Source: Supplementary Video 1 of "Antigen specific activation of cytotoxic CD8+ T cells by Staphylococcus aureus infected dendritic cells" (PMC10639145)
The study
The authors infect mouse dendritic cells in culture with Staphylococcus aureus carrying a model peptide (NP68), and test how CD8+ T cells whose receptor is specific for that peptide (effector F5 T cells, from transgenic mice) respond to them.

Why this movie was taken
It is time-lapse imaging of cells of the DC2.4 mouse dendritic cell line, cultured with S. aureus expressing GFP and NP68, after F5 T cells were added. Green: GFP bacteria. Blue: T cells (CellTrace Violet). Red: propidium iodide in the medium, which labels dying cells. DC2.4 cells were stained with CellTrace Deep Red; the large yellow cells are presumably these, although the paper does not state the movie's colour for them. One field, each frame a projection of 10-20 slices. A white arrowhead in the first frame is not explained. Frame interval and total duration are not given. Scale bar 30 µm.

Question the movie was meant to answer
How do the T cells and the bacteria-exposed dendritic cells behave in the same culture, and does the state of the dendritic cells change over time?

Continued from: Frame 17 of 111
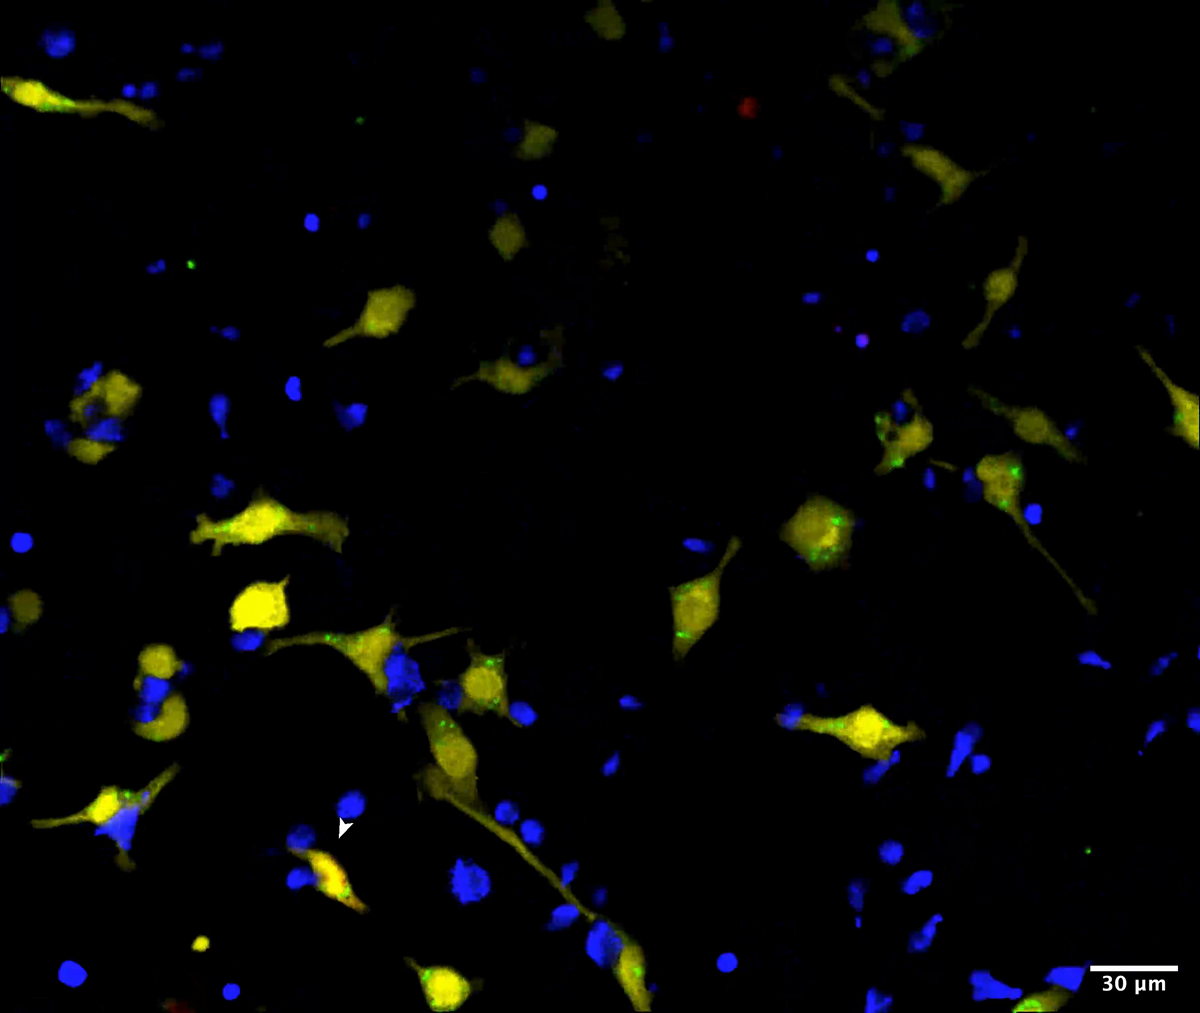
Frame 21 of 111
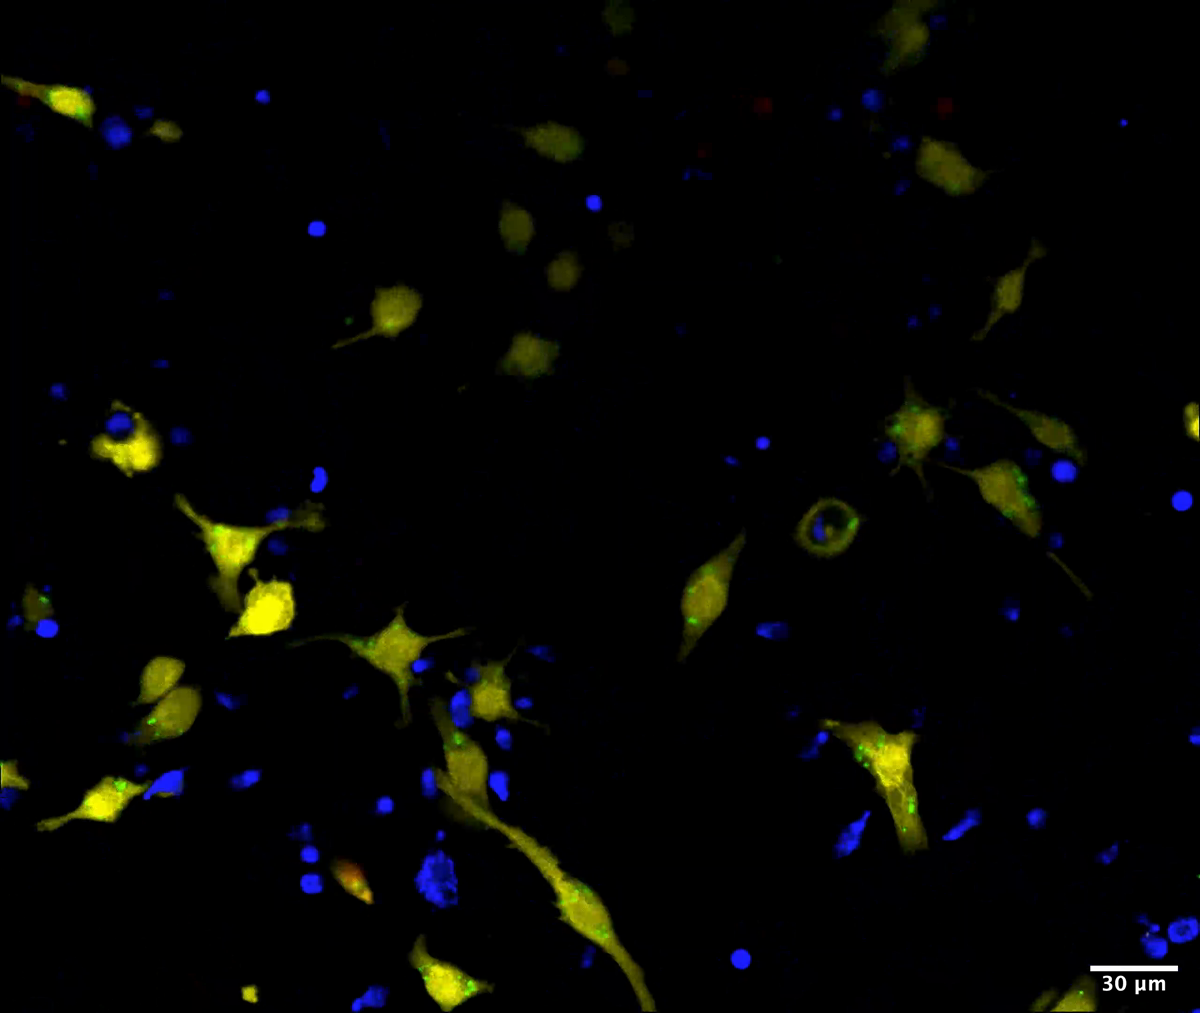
The arrowed dendritic cell now appears to be losing its membrane barrier. It narrows steadily first, losing about a quarter of its projected area between frames 14 and 20 while its propidium share hardly changes. Narrow gaps open between it and its T cells from frame 18, so the long flank contact is ending as the cell draws in. By frame 21 it has shrunk again, lost its upper process and most of its tracer signal, and its propidium share has clearly risen, with T cells nearby but detached. Shrinkage before dye entry would fit delayed death after a lytic hit, but the cell was warm-toned from the start, so bacterial toxin damage or a combination remains possible. Nearly every cell jumps between frames 20 and 21, probably because more time passed there, so the speed of its death cannot be judged.

Other contacts end without lysis: the paired bodies and the branched cell shed their T cells and stay propidium-negative. The hollowed cell fills in. The lobed cell becomes a smaller, brighter body around one notch that holds a T cell; its summed tracer signal is much the same, so it has probably compacted rather than fragmented. A rounded, bacteria-bearing dendritic cell becomes a ring around T-cell signal, perhaps by indentation or engulfment, still without strong dye entry.

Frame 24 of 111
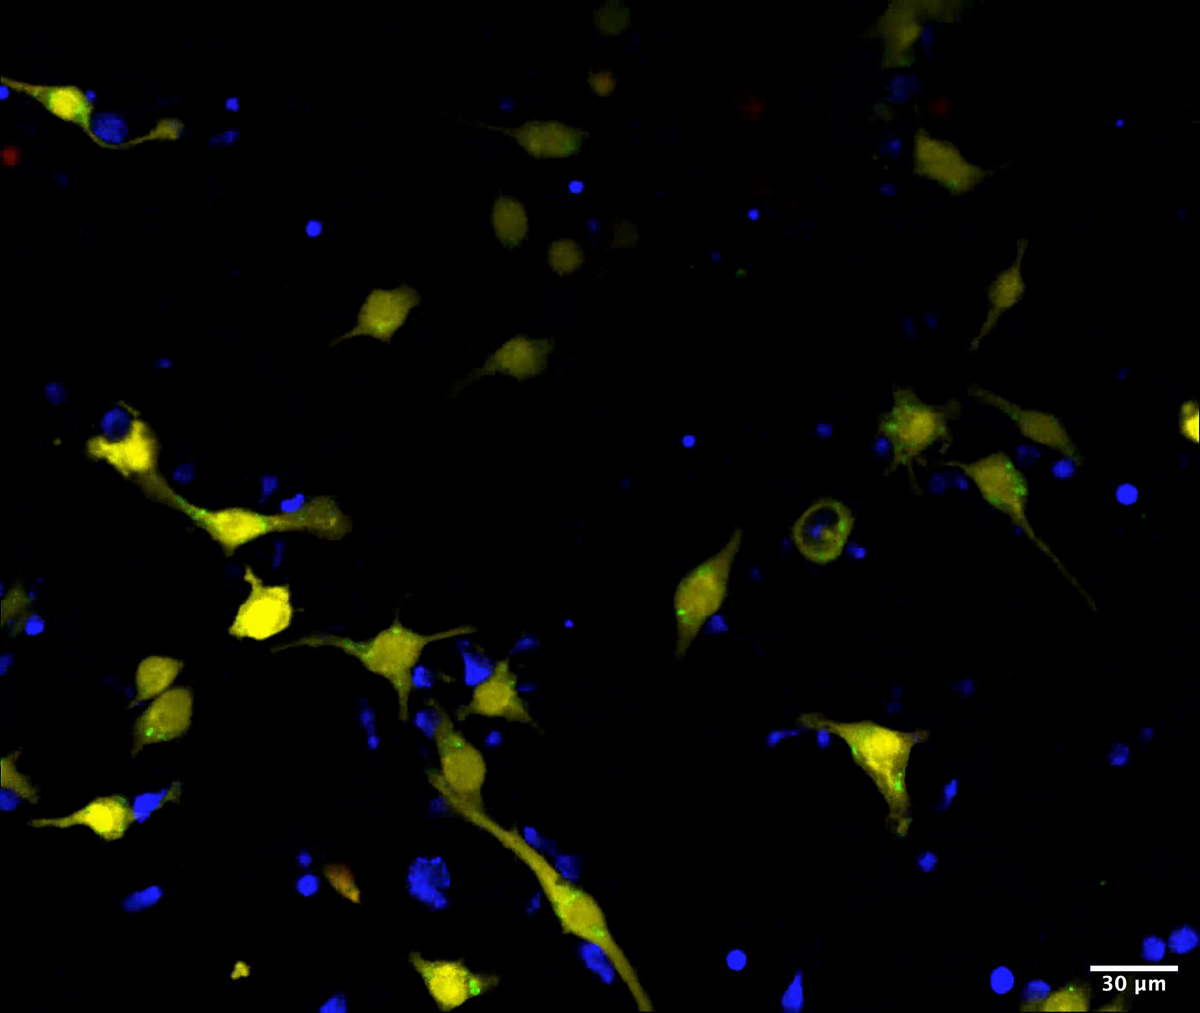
Dendritic cells are still building and reshaping processes around the T cells, so bacterial uptake and repeated contact have left their cytoskeleton working. The bright bacteria-bearing cell above the paired bodies draws in its lower process and extends another until it meets, or overlaps, the notched neighbour that still holds its T cell, while its opposite end broadens. At the upper left, a dendritic process curves around a T cell to reach a small body. The tailed cell is again continuous with the strip I called stranded, so that process had probably thinned or left the imaged depth rather than broken.

T cells keep sampling: one stretches along the far-left target's process, then shortens against its body, while others gather by the branched cell and long spindle.

The arrowed cell stays shrunken and propidium-positive without recovering. A small, faint body near the top gains warm-toned signal, from dye entry or a shift in depth. The ring-shaped cell persists around its T-cell signal without strong dye uptake, so indentation or engulfment remains unresolved.

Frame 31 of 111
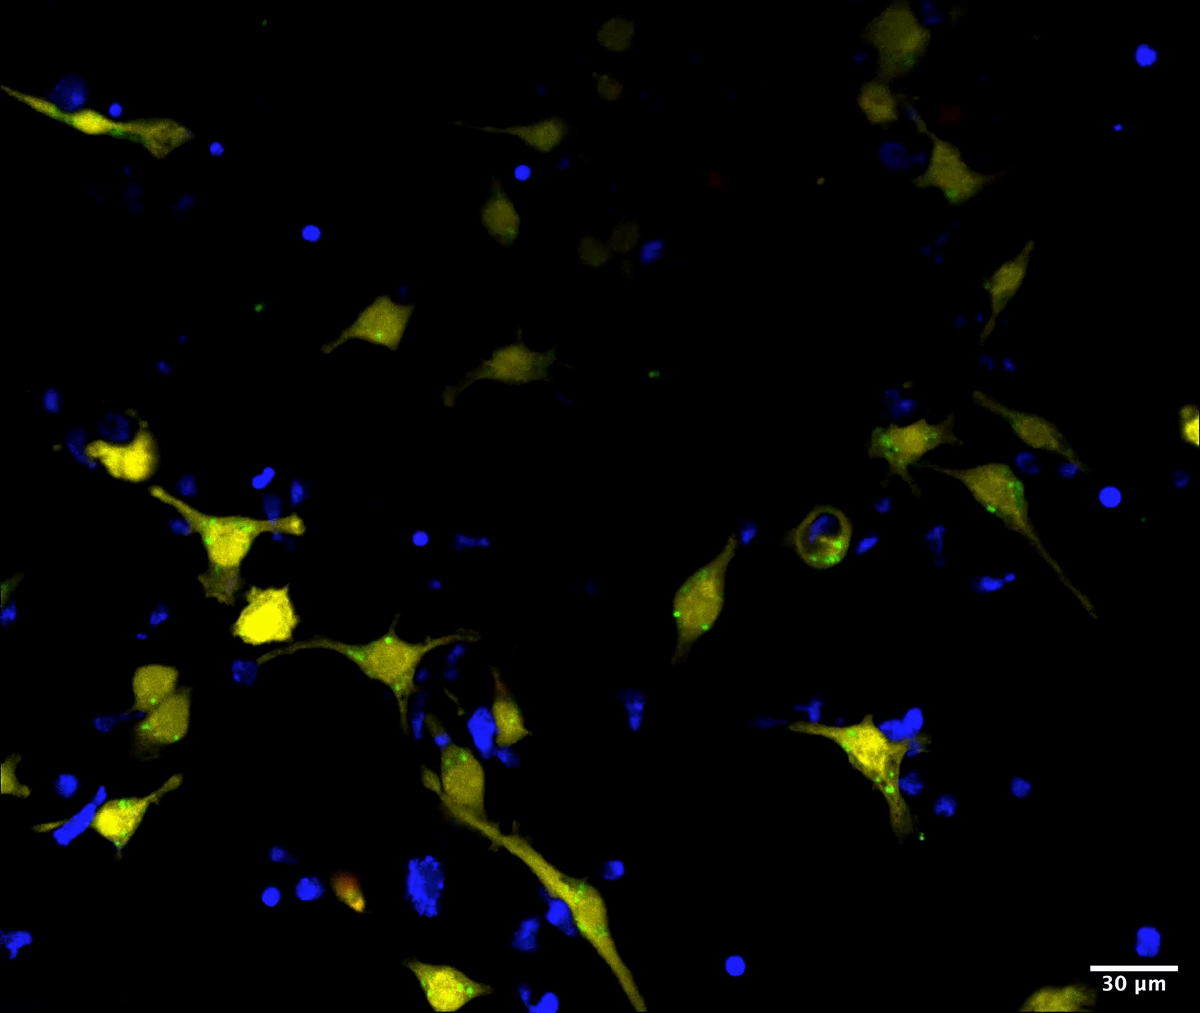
The dendritic cells are still directing their actin machinery while T cells move over them. The bright bacteria-bearing cell above the paired bodies pushes a ruffled lamella from its underside from about frame 29 as its broad end narrows; by frame 31 its link to the notched neighbour is gone, which looks like repolarisation, with the old process retracting. The T cell on the far-left target crosses the body from one process to the other, so it scans without leaving, and the target excludes propidium iodide.

The dendritic cell right of the branched one is the likeliest to be in trouble. T cells crowd it, it loses its corners and shrinks, and by frame 31 its narrowed upper end has a warm tone. A faint propidium-positive spot lay above it earlier, so overlap with debris is as likely as early membrane failure.

T cells newly cluster on the three-cornered cell at the right, without dye entry. The small top body's warm signal has faded, favouring a shift in depth over lasting dye entry.

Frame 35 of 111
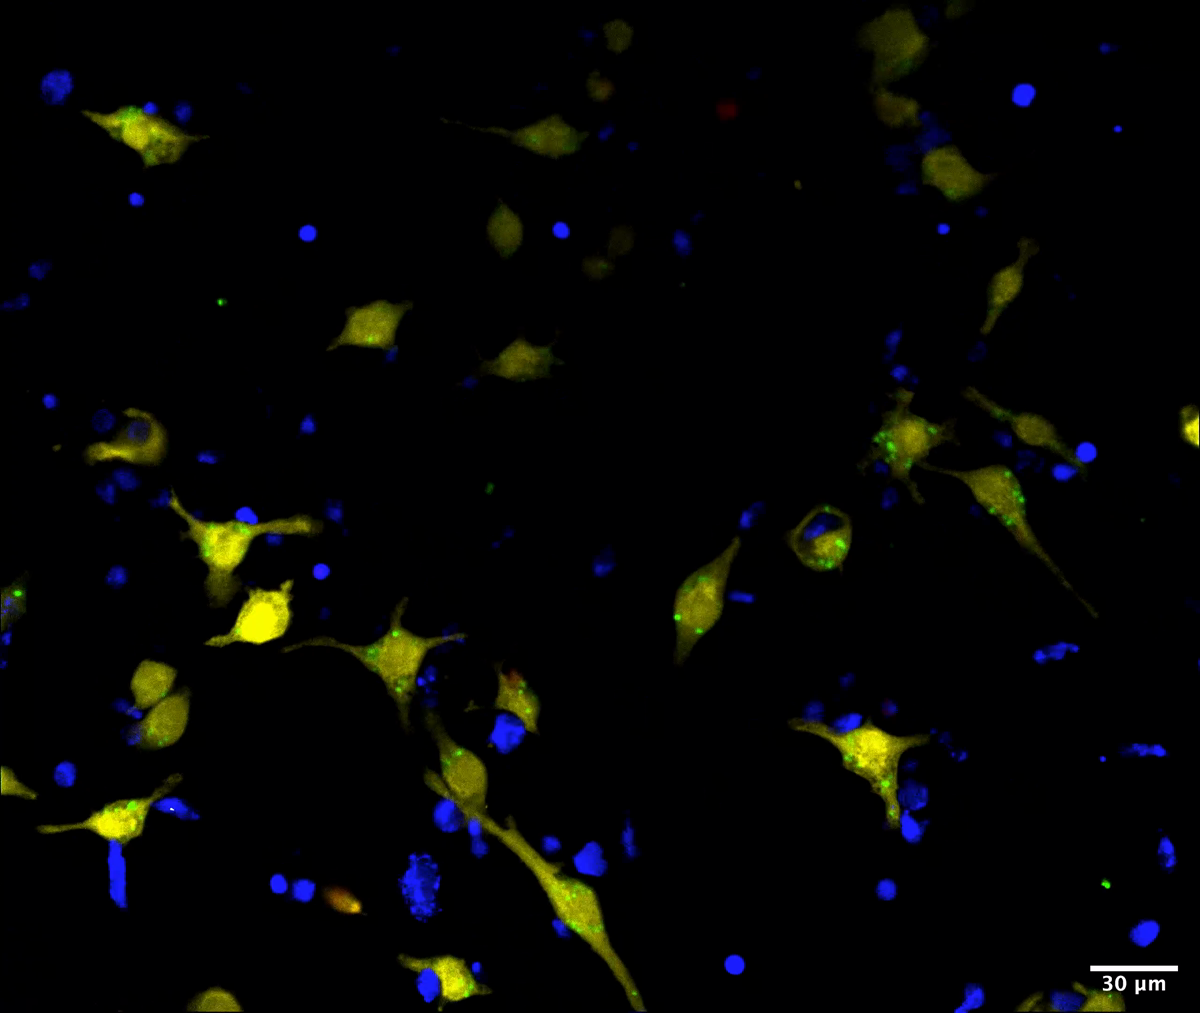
The T cells keep moving between sites on their targets, and most of the dendritic cells they visit survive. At the far left, the T cell lying across its target shifts to the underside and by frame 35 stretches away from the body, so this long visit seems to be ending without propidium iodide entry. T cells on the three-cornered cell leave its side and collect along its lower process, also without lysis.

The notched cell is changing most: it thins into a dim hook around T-cell signal, approaching the ring-shaped cell's form. Indentation or partial engulfment could spread its cytoplasm thinly, but its summed tracer signal also falls, by about a third by frame 34, which spreading alone would not explain. Tracer leakage through early injury or a change of depth could, and strong dye entry is still absent. Its bright neighbour below grows opposite processes, so that cytoskeleton works.

The suspect cell right of the branched one keeps a large T cell, which slides from flank to underside. Propidium signal strengthens only at its upper tip; a failed membrane should let dye reach the nucleus, so adherent debris remains plausible.

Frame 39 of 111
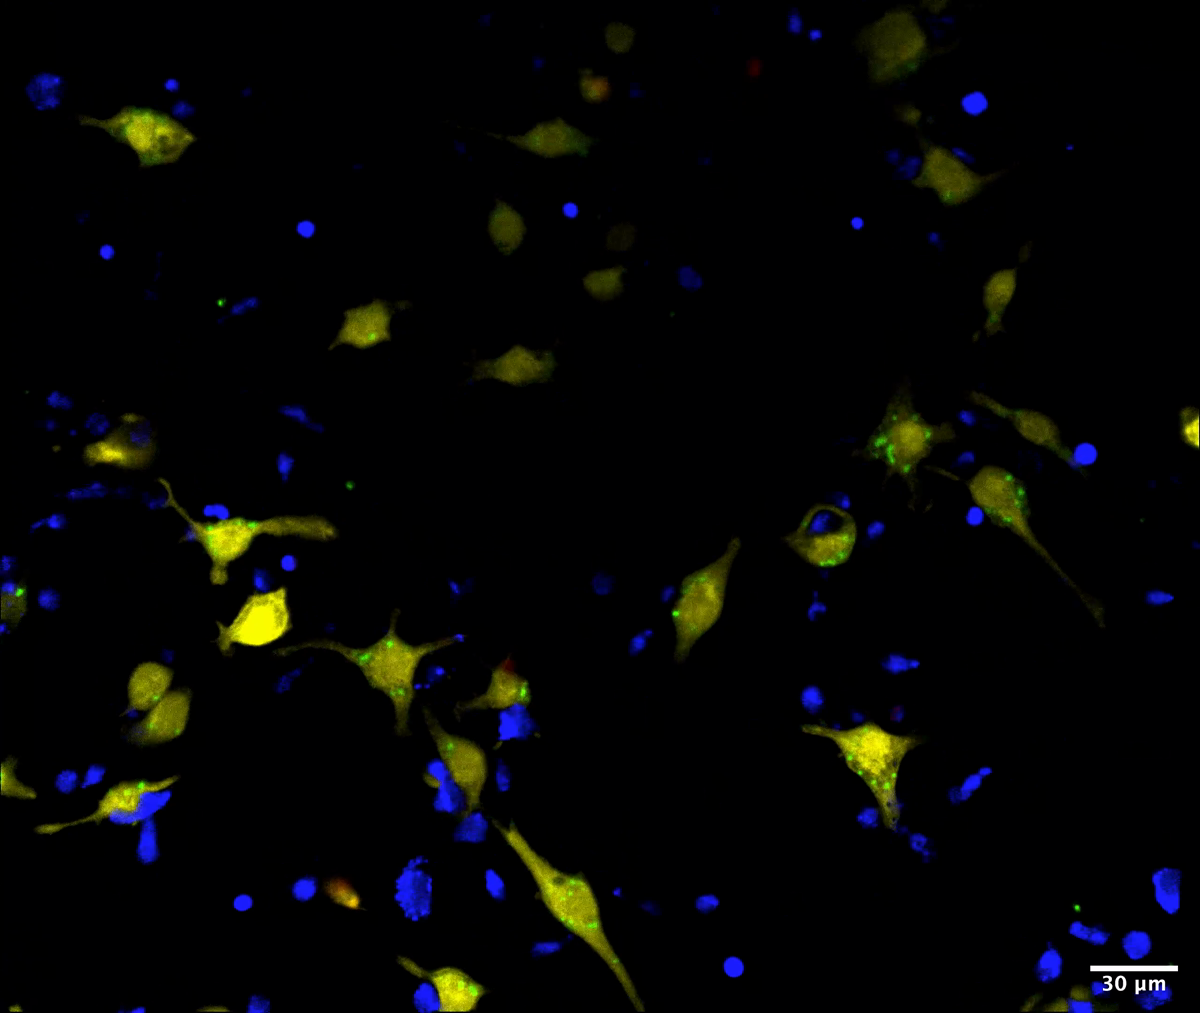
The F5 T cells are re-engaging targets as well as leaving them. At the far left, I wrongly took the stretched T cell as a sign that the visit was ending: over these frames T cells stay around that dendritic cell, and two now sit beneath it, one flattened along its body. It still excludes propidium iodide.

The suspect cell right of the branched one looks more alive. It widens and extends a corner sideways, while the large T-cell signal below it stretches away and then becomes compact again against its underside. Its propidium signal stays at the upper tip, so adherent debris is now likelier than membrane failure.

The long spindle loses its link to the dendritic cell above from about frame 37, with T cells in the gap. They may have pried the processes apart, but ordinary retraction would suffice. The notched cell's hook shortens into a smaller, uneven body without strong dye entry; injury, contraction or a change of depth could explain it. T cells largely leave the three-cornered cell, which survives.

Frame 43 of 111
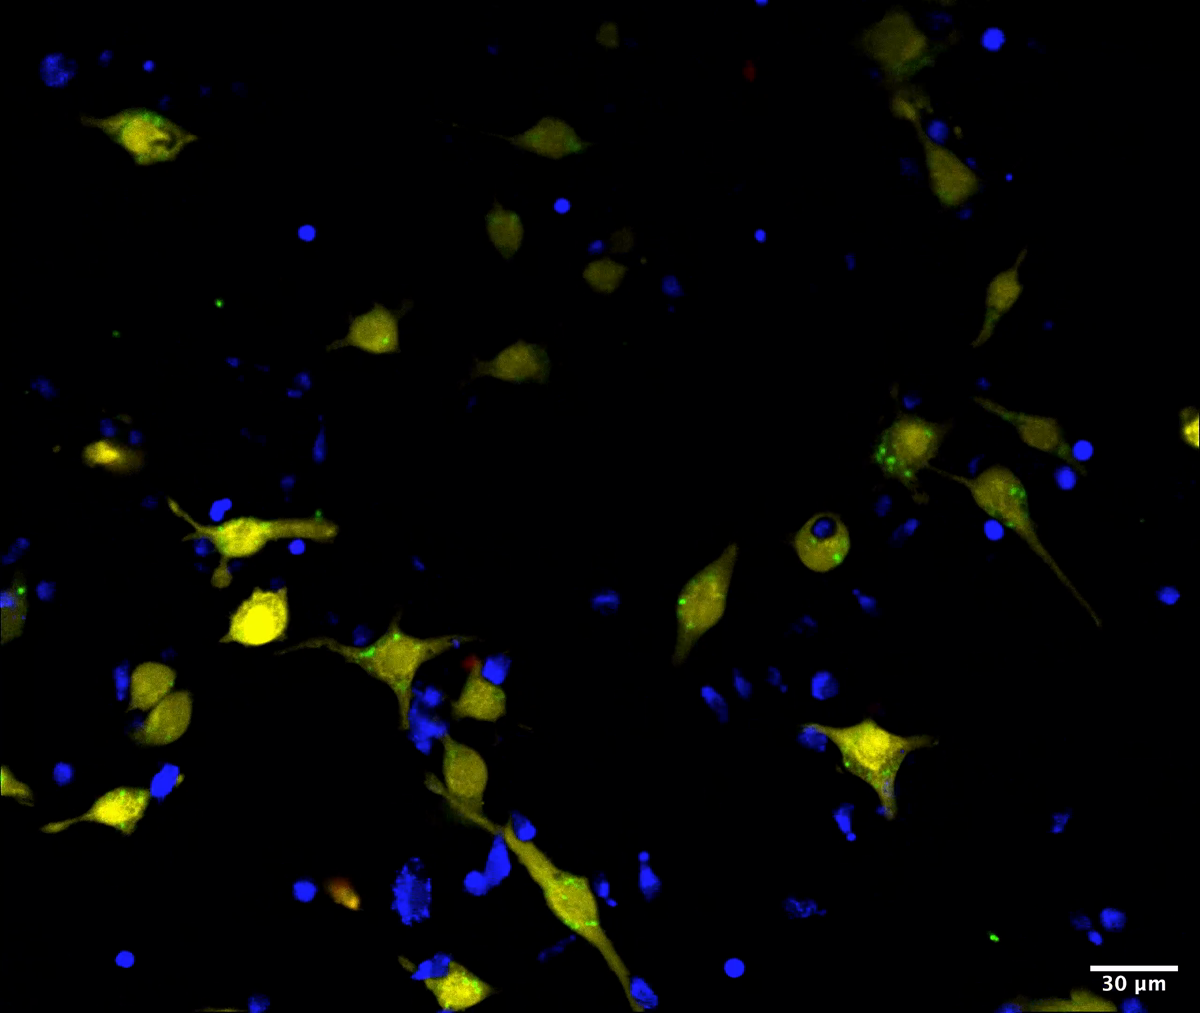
The dendritic cells keep remodelling around persistent T-cell visits, without new lysis. The ring-shaped cell changes most: its thin outer band thickens, its corner retracts, and by frame 43 it is a rounded body surrounding a compact T-cell signal. The cavity closing down favours cytoplasm tightening around one T cell or fragment, probably by engulfment or deep indentation, over tracer loss through a failing membrane, though a projection cannot prove enclosure. It excludes propidium iodide.

At the far left, one T cell slides off its target's body onto a process, stretches outward, then compacts partway along it. The process shows as a stub on one side of the T cell and a small tip on the other, so it has probably been pushed aside or pinched thin there rather than withdrawn. The suspect cell's T-cell contact shifts from underside to upper flank; the propidium spot now looks largely outside the body, further supporting debris. The spindle regains its link with the dendritic cell above, so that separation was reversible.

Near the ring-shaped cell, a bacteria-rich dendritic cell draws in processes and rounds up as its GFP puncta gather on one side, still without dye entry.

